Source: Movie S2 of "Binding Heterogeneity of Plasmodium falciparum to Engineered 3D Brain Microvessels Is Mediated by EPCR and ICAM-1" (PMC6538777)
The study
The authors build a perfusable 3D human brain microvessel network, a 13-by-13 grid of channels 80 to 100 µm wide in collagen gel, lined with primary human brain microvascular endothelial cells. They perfuse it with red blood cells infected by Plasmodium falciparum to study how these interact with the vessel wall at different flow speeds and wall shear stresses (WSS).

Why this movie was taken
It shows perfusion in a region of moderate velocity and moderate WSS (2.5 dyn/cm2, printed in the frames). The parasite line is IT4var19, a clonal line previously selected on human brain endothelial monolayers, at 2 × 10^7 infected cells/ml. The enriched suspension is about 60 to 80% infected cells. The view is a single greyscale panel, apparently transmitted light with no fluorescent marker. The printed clock counts from the start of perfusion and runs from 05:45 to 05:54 min; the caption calls it real time. There is no scale bar. Whether the endothelium was untreated is not stated for this movie.

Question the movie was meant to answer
How do the perfused cells move through the vessel and behave at its wall at this shear stress?

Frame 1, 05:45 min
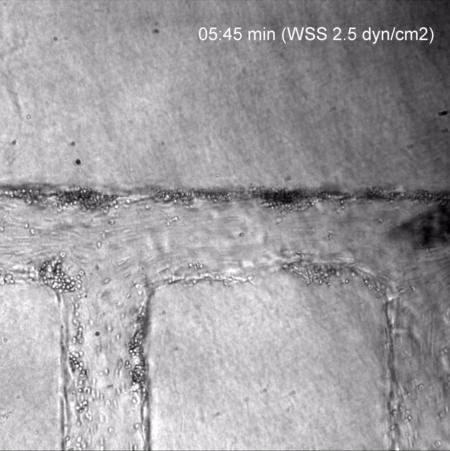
The vessel is a grid of collagen channels lined by human brain endothelium, here a main channel joined by side branches around cell-free gel. Red cells carried through it feel two opposing influences: drag from the flow, and any bonds they form with the wall. Mature *P. falciparum* displays PfEMP1 on knobs of the host cell membrane, and in other work IT4var19 binding to brain endothelium depends partly on endothelial protein C receptor, EPCR [PMC8831842]. Such binding lets infected cells sequester in small vessels and avoid clearance by the spleen. The experiment asks whether those bonds can capture and hold cells at 2.5 dyn/cm2.

Nearly six minutes into perfusion, many cells already lie against the endothelium. Small, round, sharply outlined cells pack into patches along the main channel's far wall, on a branch corner and down both sides of the branch, while mid-lumen cells are drawn into streaks along the vessel axis, as expected of cells moving during the exposure. The wall cells are therefore probably arrested or slow. The patchiness could reflect uneven receptor display, locally slower flow at corners, or cells catching on neighbours already bound. One frame cannot separate firm adhesion from rolling or settling, and without a label infected and uninfected cells look alike.

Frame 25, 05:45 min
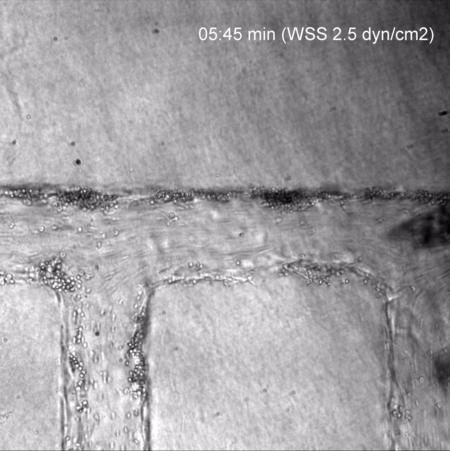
The wall-bound cells withstand the drag that carries their neighbours away, so the earlier suspicion that they are arrested or very slow gains support. Within this second, the packed cells at the branch corner and along both branch walls keep nearly the same arrangement, while the streaked mid-lumen cells are continually replaced. A few isolated cells within the main channel's outline also hold their places, probably on its floor or roof, so crowding alone cannot explain every arrest. PfEMP1–receptor bonds are the likely anchor, though the frames do not show them.

A third behaviour lies between these. Just past the first branch, one sharp cell glides steadily down the main channel near its wall at roughly eight cell diameters per second, far behind the streaks. It could be rolling on short-lived bonds or drifting in slow near-wall fluid.

The branch drains into the main channel: its cells travel toward the mouth at about two channel widths per second, perhaps a third of the main stream's speed, and their streaks bend downstream as the two merge. Local shear thus probably differs from the printed 2.5 dyn/cm2. A blurred dark mass, perhaps a clump, also rushes up the far branch toward the main channel in the last frames.

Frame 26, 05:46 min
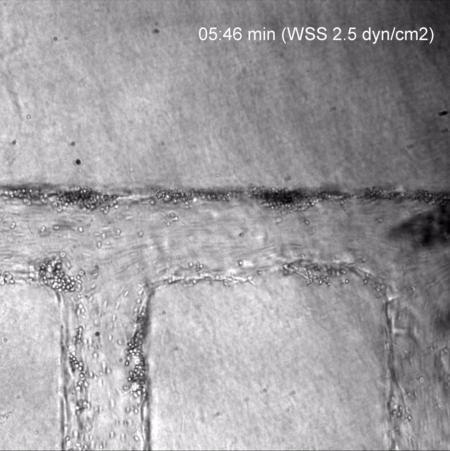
The bound cells show no movement over this single step of about 0.04 seconds: the patches on the main channel walls, the branch corner and both branch walls keep the same outline. So short a step can reveal only motion much faster than rolling, so it adds little to the case for firm adhesion. The streaked cells between them are replaced even so, and flow has not stopped.

Several sharp cells in the main channel, upstream of the first branch mouth, shift downstream by a sixth to a third of a cell diameter, equal to several cell diameters per second. Others near the mouth do not shift at all. Sharp focus alone therefore does not mark a held cell; some are slow travellers, either rolling on brief bonds or drifting close to the floor or roof.

The dark mass in the far branch has moved more than half a channel width toward the main channel in this one step, as expected of a clump carried in mid-lumen out of that branch. A larger tapered mass at the nearby junction keeps its outline while cells stream around it. It is probably lodged material or a fixed out-of-focus object; nothing here shows that it is parasite-driven.

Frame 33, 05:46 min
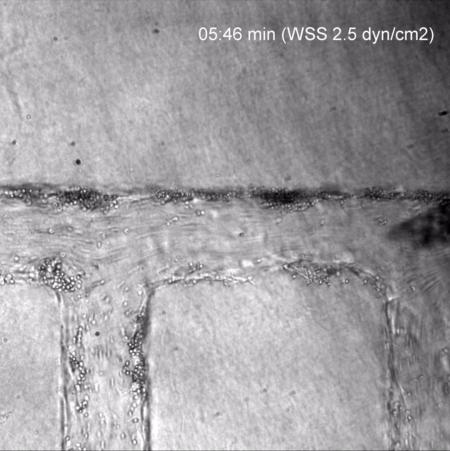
The suspension now looks like three populations. Packed cells at the branch corner and along the walls still resist drag, with patch outlines unchanged. Streaked cells travel freely in mid-lumen. Between these, small, sharp cells in the main channel creep downstream: over about a quarter of a second, several upstream of the first branch mouth each advance by roughly one to three cell diameters and can be followed from frame to frame, at about four to ten cell diameters per second. A single cell near the branch mouth and a pair farther downstream do not move.

Many sharp isolated cells are thus slow travellers rather than held cells. Drift close to the floor or roof could contribute, but it is probably not enough: in-focus cells in the middle of the slower branch move several times faster than these creepers in the faster main channel. Brief bonds with endothelial receptors would explain the extra slowing, although rotation, the mark of rolling, cannot be resolved.

The branch patches also have a changing fringe of loose cells, while their cores stay put, so attachment seems firmest within the patch. I see no clear capture or detachment event. The shadow in the far branch has cleared; the tapered junction mass remains.

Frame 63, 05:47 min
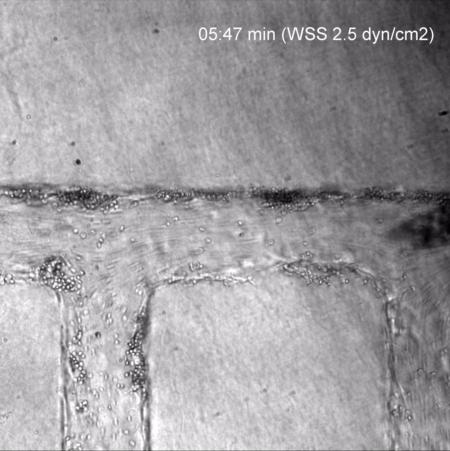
The branch now carries more slow red cells, while the packed cores on its walls stay anchored. Late in this second, its lumen fills with more separate, round or slightly elongated cells, all travelling toward the mouth. The branch stream keeps its speed of about two channel widths per second, so a denser batch near the floor or roof, rather than a dip in flow, explains them.

Adhesion is nevertheless changing at the patch edges. On the branch's upstream wall, the cell at the mouth-facing end of a small knot, in place since the start, lets go about half a second in; its neighbours stay. Deeper along the same wall, one cell creeps toward the dense cluster by about one cell diameter in this interval. It is far slower than anything moving beside it, which fits rolling on bonds that break and re-form and is hard to explain by drift.

In the main channel, the single cell near the branch mouth holds as a loose group of about five cells drifts up to and past it at about five cell diameters per second, so its new neighbours are passing rather than newly arrested. Extra slow cells thus pass within reach of the wall without the patch cores clearly growing within a second.

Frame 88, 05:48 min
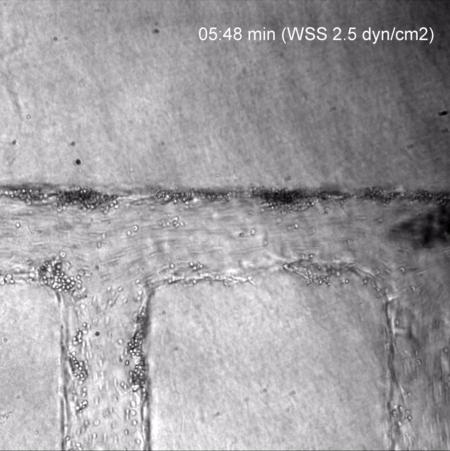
The corner patch keeps both its core and its tail through this second. The notch in its shoulder, facing the main flow, was already there; loose cells slide through it, some blurred into streaks, and leave its outline unchanged. These cells skim the patch without binding, although PfEMP1 on bound neighbours does not rule out brief contacts.

On the branch's upstream wall, the slow creeper reaches the deep end of the dense cluster and can no longer be told apart from it. A cell that rolls until it meets bound neighbours may join them there, which would let patches grow from the upstream side, although I cannot see whether it has stopped for good.

In the main channel, the single cell near the branch mouth holds throughout, as does a pair farther along. Just past the branch's downstream corner, a third cell settles beside two held ones early in the interval and stays, for now an arrest of under a second. More cells lie beside the pair by the end, too late to call capture. A loose group nearby drifts several cell diameters along the channel, at about five per second, far slower than the streaked cells.

Slow round cells still cross the branch, yet no patch core clearly enlarges.

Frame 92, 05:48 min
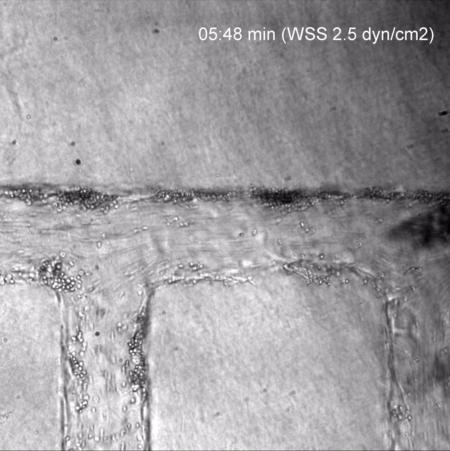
Creeping cells pass held ones in the main channel. In this sixth of a second, two or three sharp cells that had come alongside the mid-channel pair slide about one cell diameter downstream and clear it, while the pair itself does not move. A small group closer to the far junction advances by about the same, and a cell along the near-wall patch by nearly two. Streaked cells outrun them all.

These steps equal roughly six to ten cell diameters per second. PfEMP1–receptor bonds that break and re-form could set this pace, though slow drift near the floor or roof remains possible, and cell rotation cannot be resolved. The pair and the single cell near the first branch mouth stay fixed in the same stream, so slow flow alone does not explain their arrest.

Blurred dark material leaves the far branch at its mouth, below the tapered junction mass, and then a second body appears deep in that branch and moves toward the main channel, so suspended clumps are draining out of it. Their origin is unclear, since the tapered mass keeps its outline. The wall patches hold without visible growth.

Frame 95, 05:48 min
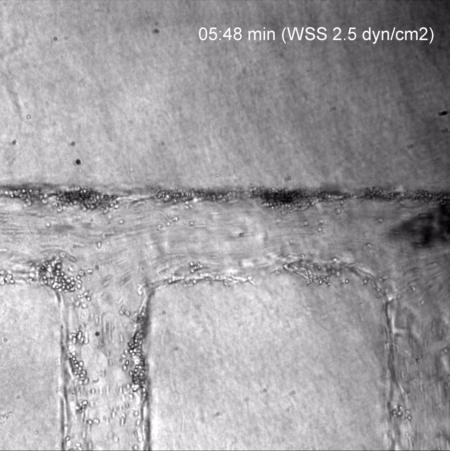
A red cell skirting the near-wall patch, upstream of the far junction, now gives the clearest example of slow travel. It advances steadily, about two cell diameters in an eighth of a second, along the patch's lumen-facing edge while the packed cells beneath stay put. Cells also creep past the mid-channel pair, whereas the pair itself and the single cell beside the first branch mouth hold. Short-lived PfEMP1–receptor bonds could slow the moving cells, but the patch-edge cell is fast enough that drift in slow near-wall fluid would do, and it does not stop.

The first corner patch keeps its core. A few cells now sit just beyond its tail, inside the branch, having come up from deeper in it with the outflow. Neither capture nor rolling can be claimed in so short a time.

The far branch's shadow shifts toward the junction and clears, as expected of a clump carried out into the main channel.

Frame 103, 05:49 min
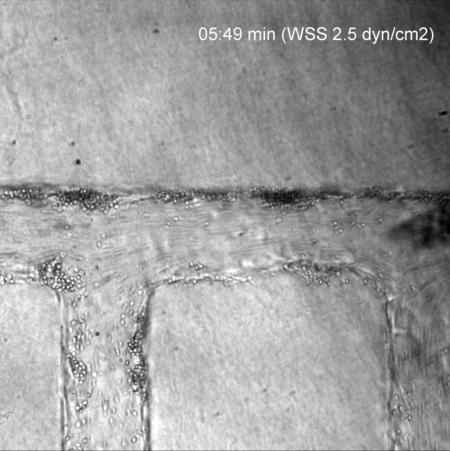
Drag clears the cells that sat just beyond the first corner patch's tail, while the packed core and tail hold. Within a third of a second this small group slides out through the mouth and is swept into the main stream, so it was passing or only weakly held, not newly captured. Meanwhile other loose cells come up the upstream wall from deeper in the branch and bunch around the small knot there. The dense cluster farther in keeps its shape. Attachment there may rest on more PfEMP1–receptor bonds per cell, or on shelter from neighbours.

The opposite branch patch loses a few lumen-facing cells but keeps its core. Deeper along that wall, beyond the patch, a cell that had been gliding toward the mouth comes to rest against bare endothelium in the last few frames. It has no bound neighbours to catch on, but the halt is too recent to call arrest.

In the main channel, the single cell near the branch mouth still holds, and the loose downstream cells now lie nearer the far junction, consistent with continued slow travel.

A shadow reappears in the far branch and moves toward its mouth, another passing clump.

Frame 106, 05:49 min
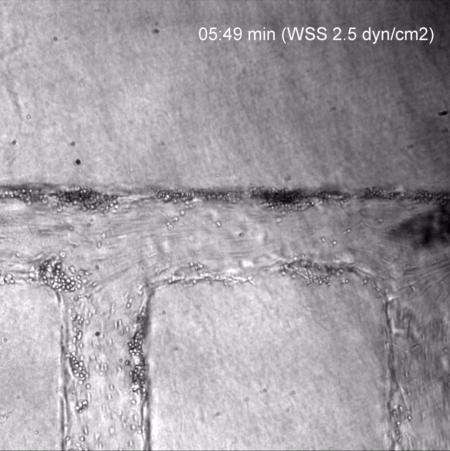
The loose cells that had just gathered around the knot on the upstream branch wall are not firmly captured. Within about an eighth of a second they rearrange and spread along the wall toward the mouth, as the branch's outflow would carry them, while the knot and the dense cluster farther in keep their cores. Their rounded outlines, set against the streaks in the main channel, fit slow travel near the wall, perhaps helped by brief PfEMP1–receptor bonds. A fringe of cells also skirts the first corner patch while its packed core stays put.

On the opposite wall, the cell that halted beyond the patch stays where it stopped as others glide past it, so its contact is already holding against drag, if only briefly.

In the main channel, the mid-channel pair stays fixed and the cells near it move on. Close to the far junction, a loose group streams past a single cell that stays. Cells in similar flow therefore differ in retention, which could reflect how many bonds each has made, how much receptor lies beneath it, or whether it is infected at all.

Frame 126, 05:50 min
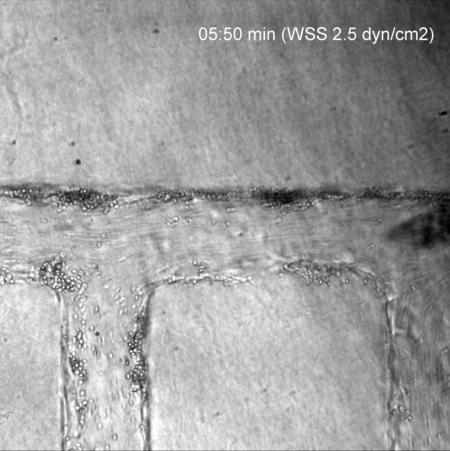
A blurred clump carried out of the branch tests the bound cells beside it, and they hold. It shows first deep in the branch, then between its wall patches, and then slants across the mouth beside the downstream corner, covering nearly two channel widths in a third of a second. That is more than twice the pace of the sharp cells there, as expected if it rides in mid-lumen. The first corner lies where the two streams merge, and locally lower shear there could help infected cells stay bound.

On the branch's downstream wall, the recently halted cell sits still for about half a second and then creeps toward the mouth by less than one cell diameter, staying in contact. Slow rolling after a pause fits bonds that release upstream and re-form downstream.

In the main channel, the small cluster just past the downstream corner shows both outcomes at once. One member hops forward by half a cell diameter and holds again, one does not move, and a third, which had been lying against them, breaks away at the end. Loose cells spread downstream from the fixed mid-channel pair, and the single cell close to the far junction stays.

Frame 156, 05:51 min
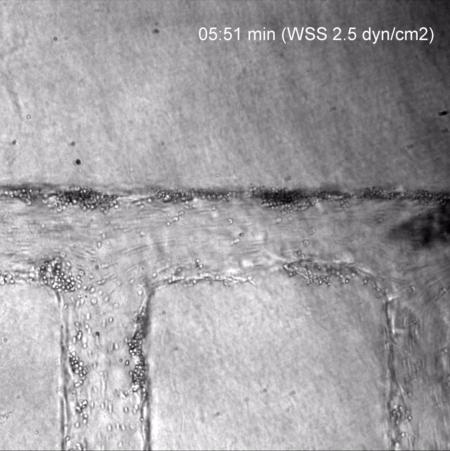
Two cells on opposite branch walls now roll slowly against the endothelium, and one of them stops. On the downstream wall, deep to the patch, the cell that halted earlier creeps on toward the mouth at about one cell diameter per second and then comes to rest. On the upstream wall another single cell creeps toward the dense cluster at about the same pace, covering one to two cell diameters. In-focus cells in mid-branch pass more than twenty times faster, so drift alone is unlikely; bonds that break and re-form, probably PfEMP1 with its receptors, would produce this speed.

In the main channel, the cell that broke away from the small cluster past the downstream corner travels off at about a dozen cell diameters per second. Of the two that remain, the upstream one slides up against its neighbour and both stay, so retention differs even between touching cells.

The branch stream still feeds the faster main stream, its oval cells giving way to longer streaks at the mouth. The cores of the corner and branch patches stay put, with turnover mostly at the corner's loose tail. The far-branch wall cluster looks slightly denser, too briefly to establish capture.

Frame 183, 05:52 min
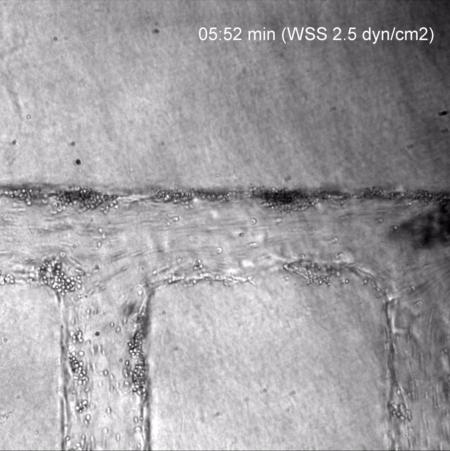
Two clumps drain from the branch, and the anchored cells withstand both. One blurred clump runs along the branch's upstream wall to the mouth, nearly two channel widths in a third of a second. A second follows more slowly along the opposite wall, passing the packed patch over roughly half a second to near the downstream corner. The clumps may be aggregated red cells or debris; their makeup cannot be resolved. Both brush past adherent cells, at least in projection, without visibly dislodging a patch core or seeding a new cluster. The lone cell that rolled to a stop on the downstream wall also stays as the second clump goes by, so it now counts as captured for about a second.

Loose cells strung along the upstream branch wall thin out, leaving a tighter knot of a few, and the corner patch's fringe also turns over. Deeper on that wall, the slow creeper closes on the dense cluster. Many PfEMP1–receptor bonds per cell, or shelter within the packed group, would explain why cores outlast fringes.

In the main channel, the single cell near the branch mouth and two cells past the downstream corner persist, while loose cells around the fixed mid-channel pair have changed, so stable arrest and turnover continue side by side.

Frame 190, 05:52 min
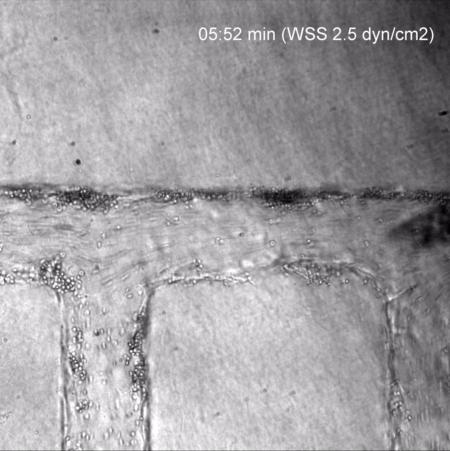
A clump now shows outflow from the branch directly: it rides the branch's downstream wall to the mouth, rounds the corner and runs along the near wall of the main channel to the next wall patch. It covers about twice as much distance per frame in the main channel as in the branch, as expected when slow branch fluid joins the faster stream. It also lengthens along the flow, through stretching or motion blur.

The clump passes, at least in projection, the small cluster beyond the corner, whose two long-held cells stay put. PfEMP1–receptor bonds remain the plausible anchor, though the clump may have passed at another depth. Two cells beside the corner only creep meanwhile, probably in slow near-wall fluid.

Loose cells gather along the near wall just upstream of the first corner patch, too recently to call capture. The far-branch cluster thins and rearranges, so its apparent densening earlier was not lasting capture.

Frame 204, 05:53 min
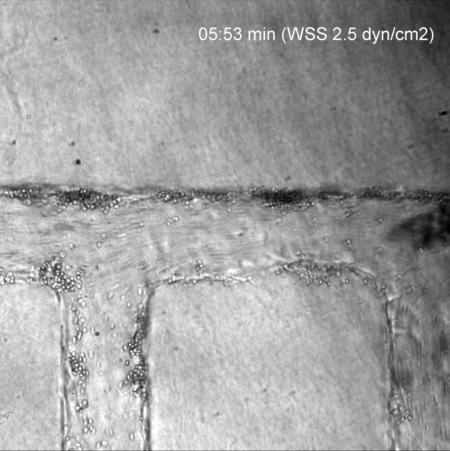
Adherent cells and loosely held neighbours keep separating under drag. On the branch's upstream wall the compact knot keeps its few cells, while loose ones slide off its mouth-facing end and, over about half a second, string out almost to the corner patch's tail, as expected from outflow in slow near-wall fluid. The denser cluster deeper in keeps its core, and the single cell that had been creeping toward it reaches its deep edge and merges with it. Rolling cells that stop against bound neighbours would enlarge a patch one cell at a time, though I cannot see whether this one has stopped for good.

On the opposite wall, the lone cell that rolled to a halt deeper than the patch still has not moved.

The cells that had gathered just upstream of the corner patch have thinned, so most were passing rather than captured. Several isolated mid-channel cells have also gone from their earlier places, whereas the single cell near the branch mouth, the mid-channel pair and the two cells past the downstream corner persist.

A few cells now project from the downstream wall patch into the lumen; they may be new arrivals, but too recent to call arrested. Shadows in the far branch move toward its mouth, more passing clumps.

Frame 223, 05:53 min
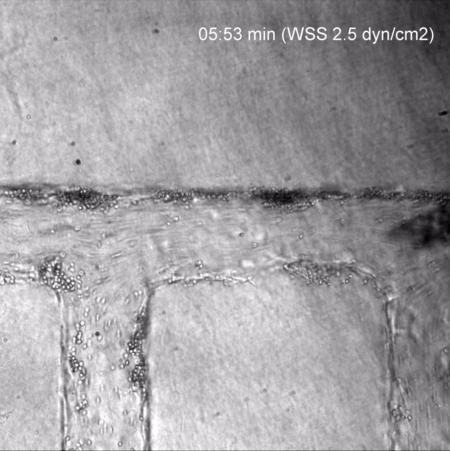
Drag keeps sorting the suspension into anchored, creeping and free cells. The clearest creeper runs along the main channel past the first branch, toward its near wall: it advances smoothly by about five cell diameters in two thirds of a second while streaked cells race past. That speed, about eight cell diameters per second, fits rolling on short-lived PfEMP1–receptor bonds, though near-wall drift could look similar. Another cell behaves differently. It comes up against the mid-channel pair, rests there for about a quarter of a second and then slides on, as if bound neighbours or local receptors slowed it. The pair itself does not move, nor do the two cells past the downstream corner.

Along the branch's upstream wall, loose cells keep changing beside the fixed knot, while the dense cluster deeper in and the corner patch core remain anchored. A fresh batch of slow, oval cells crosses the branch lumen late in the interval. One cell stops against the small cluster deepest on the upstream wall, too recently to call arrest, but no core visibly enlarges.

A clump leaves the far branch and slants from its mouth into the main channel, so that branch also drains into the main stream.

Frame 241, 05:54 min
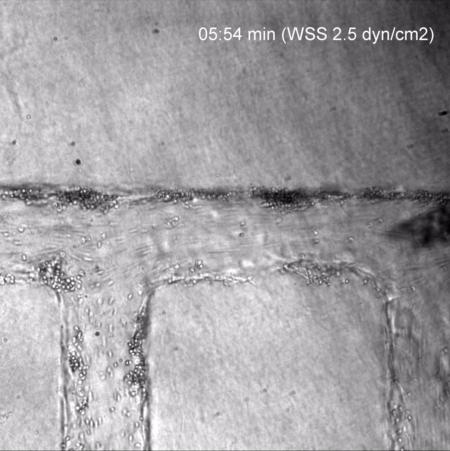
Anchored cells keep resisting drag as another batch of slow cells moves through the branch. The corner patch core, the dense clusters on both branch walls and the single cell near the branch mouth hold, while separate oval cells between them change position and give way to slanting streaks where the streams merge.

The clearest capture of the movie has lasted: the lone cell that stopped on the branch's downstream wall, crept about two cell diameters and stopped again has now held for about three and a half seconds. On the opposite wall, the cell that stopped at the deepest small cluster is still there after about one second. A small knot nearer the mouth persists while neighbours come and go. A string briefly connects it to the corner patch's tail and then clears, and the knot later looks longer. Strong and weak retention thus sit side by side in similar flow, perhaps because PfEMP1–receptor bond numbers differ between cells, or because uninfected cells are among the passers.

The mid-channel pair holds, as do the two cells past the downstream corner, now with extra neighbours. The far-branch wall cluster also extends, but it thinned after an earlier gain. Over these nine seconds, patches persist, fringes turn over and new arrests are few.

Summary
The collagen channels, lined with brain endothelium, carry red cells under two opposing influences: drag from the flow and attachment to the wall. Already at 05:45, packed cells line the main channel's far wall, the first branch's upstream corner and both of its side walls. Those patch cores resist drag through 05:54, while mid-lumen cells stream past. In other work, IT4var19 binds brain endothelium partly through EPCR [PMC8831842], so PfEMP1–EPCR bonds are a likely anchor, but this unlabelled movie cannot show them.

Both branches drain into the faster main channel throughout, and clumps carried out of them leave the cores in place. Between held and free cells lie two slower classes. Many sharp cells glide along the main channel at roughly four to ten cell diameters per second. A few on the branch walls creep at only about one. One of these arrives on bare wall at 05:49, rolls on about two cell diameters and is still held at 05:54; two others creep up to the dense upstream-wall cluster. A knot cell is lost near 05:46, and fringes turn over, so gain and loss both occur, one cell at a time.

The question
At a nominal 2.5 dyn/cm2, perfused cells travel as fast mid-lumen streaks, glide slowly along the wall, creep, or stay held at the endothelium. The 05:45, 05:49 and 05:54 frames show held patch cores and a fixed mid-channel pair; the notes from 05:49 to 05:52 follow one cell from arrival through creeping to arrest. Creeping at one cell diameter per second, beside cells moving over twenty times faster, is hard to explain by drift and fits rolling, though rotation is unresolved. The faster gliders could be drifting in part, yet they are slower than in-focus cells in mid-branch, where flow is weaker. New arrest is rare in nine seconds, and no core detaches. Without labels, an uninfected control or a receptor block, neither infection status nor PfEMP1 dependence can be assigned.

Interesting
1. Single cells creep along the branch wall at about one cell diameter per second and end at the deep edge of a cluster or at a standstill. Patches may grow by rolling cells stopping against bound ones. Confidence is moderate for the motion, low for the mechanism, from three cells. In other work, infected cells rolled on CD36 but bound without rolling to ICAM-1 and three other receptors; EPCR was not tested [PMC7066226]. Blocking EPCR, ICAM-1 and CD36 in turn, with labelled cells tracked for minutes, would show which bond permits creeping.

2. Adherent cells form a dense patch at the upstream corner where the slow branch stream joins the main flow, although other patches lie on straight walls. Locally low shear or uneven receptor display may favour binding there. Confidence is low, from one corner, though a companion movie at 0.15 dyn/cm2 also shows a very dense mass in a channel corner. Mapping velocity with beads, staining EPCR and comparing many junctions with flow reversed would test this.

3. Dark clumps travel out of both branches, and one lengthens as it enters the main channel. They could be red cell aggregates, shed endothelium or debris, and the lengthening may be motion blur. Their passage is certain, their identity unknown. High-speed imaging with red cell, parasite DNA and endothelial labels, plus perfusion of uninfected blood, would identify them.

